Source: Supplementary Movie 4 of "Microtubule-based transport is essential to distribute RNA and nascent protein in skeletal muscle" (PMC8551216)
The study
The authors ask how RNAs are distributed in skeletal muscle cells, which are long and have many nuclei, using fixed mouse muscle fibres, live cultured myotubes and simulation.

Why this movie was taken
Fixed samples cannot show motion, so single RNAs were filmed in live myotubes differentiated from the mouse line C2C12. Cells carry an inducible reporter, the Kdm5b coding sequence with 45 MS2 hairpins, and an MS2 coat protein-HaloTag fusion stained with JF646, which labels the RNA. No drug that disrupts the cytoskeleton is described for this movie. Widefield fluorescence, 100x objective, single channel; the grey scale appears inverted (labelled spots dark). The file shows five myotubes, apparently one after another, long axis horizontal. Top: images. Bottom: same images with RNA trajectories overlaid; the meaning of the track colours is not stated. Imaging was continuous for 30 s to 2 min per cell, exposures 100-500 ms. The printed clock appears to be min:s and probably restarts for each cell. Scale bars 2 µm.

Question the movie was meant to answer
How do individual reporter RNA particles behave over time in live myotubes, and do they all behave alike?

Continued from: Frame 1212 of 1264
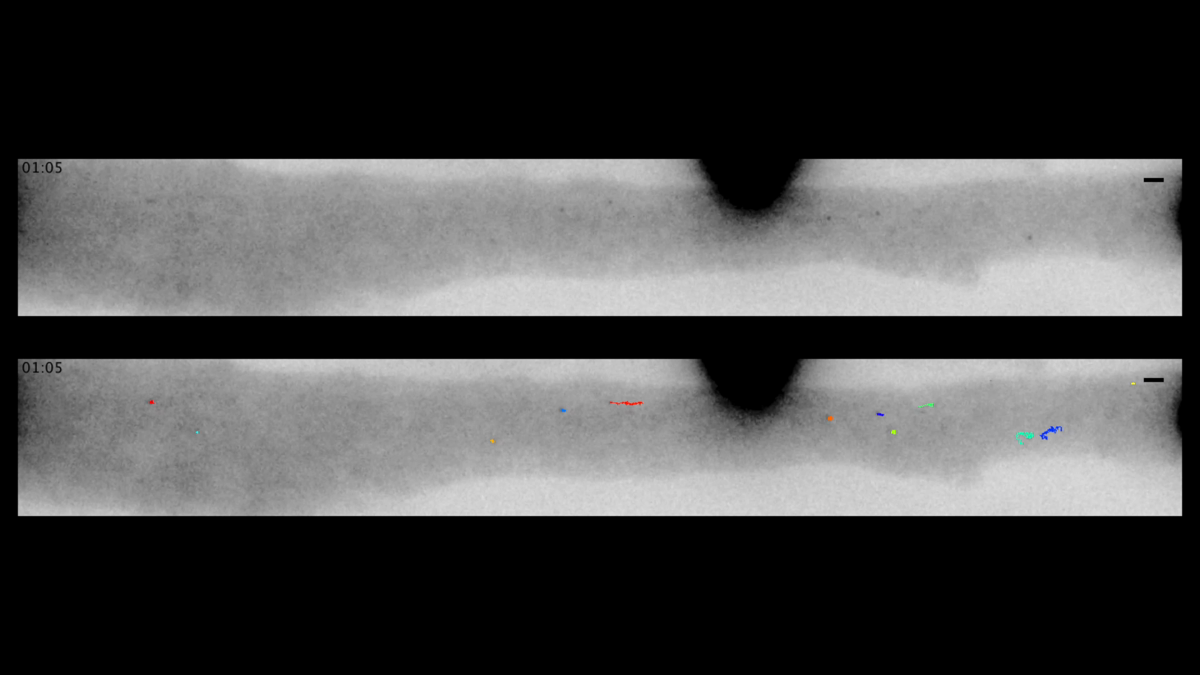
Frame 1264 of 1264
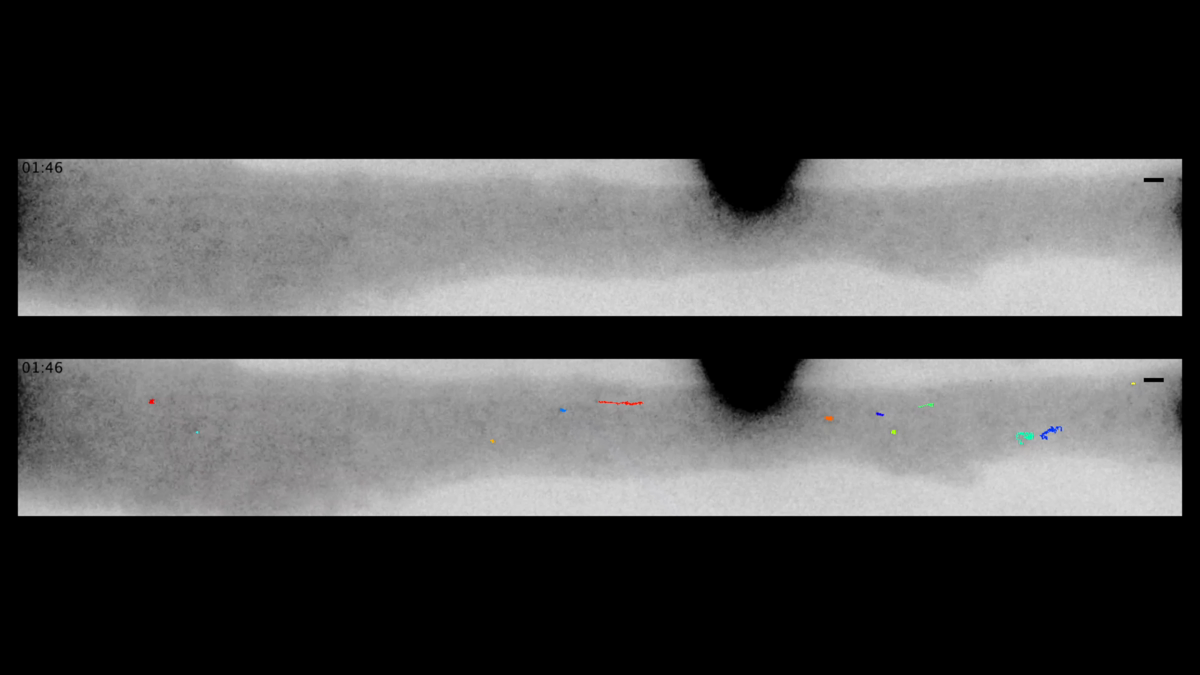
Confinement outlasts the first minute: by 106 s, several of this myotube's reporter RNAs have added only small steps to knots still well under a micrometre across. This favours lasting tethers or cages over brief pauses.

The isolated RNA beyond the marginal body moved about another micrometre away from it, mostly by 85 s, bringing its path to roughly 4 µm. Nearly a minute and a half of intermittent progress in one direction favours slow directed transport with pauses over channelled diffusion, which should have carried it back as often as forward. The RNA that first moved crosswise instead filled in its own patch less than 2 µm wide, still faintly visible there at the end, so it now looks more like locally caged diffusion than transport.

The reporter RNAs therefore do not all behave alike, but even the farthest excursion here is small beside more than 110 µm of cell. As most RNA signals have faded into the haze, probably largely through bleaching, later movements could be missed.

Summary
In these myotubes, reporter mRNAs share a long, multinucleate cytoplasm through which they disperse but in which, over seconds to minutes, most barely move. These notes follow the last three of the five cells. The third (1–52 s) held scores of RNAs along about 100 µm. Most stayed in knots about half a micrometre across, some wandered in patches about 2 µm wide, a few moved lengthwise, one of them after about 35 s of stillness, and two converged until their signals overlapped. The fourth (0–32 s) held roughly a hundred RNAs. Most were again confined, but one at the upper margin travelled about 4 µm by 7 s and retraced its path from 14 s, and at least two knotted RNAs moved lengthwise after 20 s. The fifth (2–106 s) held only about a dozen. About eight stayed confined, while one isolated RNA crept about 4 µm in one direction. Local tethers or cages probably cause the restraint, while motor runs along the cell's axis probably allow many of the longer excursions. Fading, probably mostly bleaching, limited later tracking.

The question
The movie largely answers it. The RNAs do not all behave alike: most jiggle within about half a micrometre, some explore small patches, and roughly a tenth of those that could be followed for 12 s or more made lengthwise excursions of about 1–5 µm. Frames 724–792 show this mixture in the third cell, 980–1024 in the fourth, and 1212–1264 in the fifth, where sparse RNAs make mislinked tracks less likely. Switching in frames 792, 1024 and 1212 argues against strictly fixed classes. The movie alone does not show what confines most RNAs or what moves the rest. In the companion movie with nocodazole, which disrupts microtubules, the same measurement found lengthwise excursions of a micrometre or more in 3 of 196 tracks, against 19 of 194 here, so many probably depend on microtubules; few cells and different magnifications limit that comparison.

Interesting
First, some RNAs stayed knotted for 13–35 s, then moved lengthwise. Tether release, cage escape or motor engagement could explain this. I am fairly sure of the switch in the third cell, where the spot stays visible throughout, less so in the crowded fourth. In fibroblasts, releasing ribosomes with puromycin makes β-actin mRNA more mobile [PMC4764586], so sparse, bleach-resistant labelling with change-point analysis, with and without puromycin, would test for translation-linked tethering here.

Second, the excursions differ in kind. Some RNAs ran at about half a micrometre per second or faster, and some doubled back along nearly the same path, while the isolated RNA in the fifth cell crept at 0.05 µm per second without turning. The authors' movie of motion categories shows what looks like this RNA as its example of directed "crawling". Fast runs probably reflect motors on microtubules; whether creeping uses motors or moving filaments is a guess. Imaging RNA with labelled microtubules, then applying inhibitors of kinesin or dynein, would help separate these.

Third, RNAs occupied about 90–115 µm of cell, although the longest excursions were only micrometres. Slow cumulative spread or export from several nuclei could reconcile this. The contrast is clear, the explanation speculative. Marking nuclei and following RNAs from reporter induction over hours, including in myotubes with few expressing nuclei, would test it.

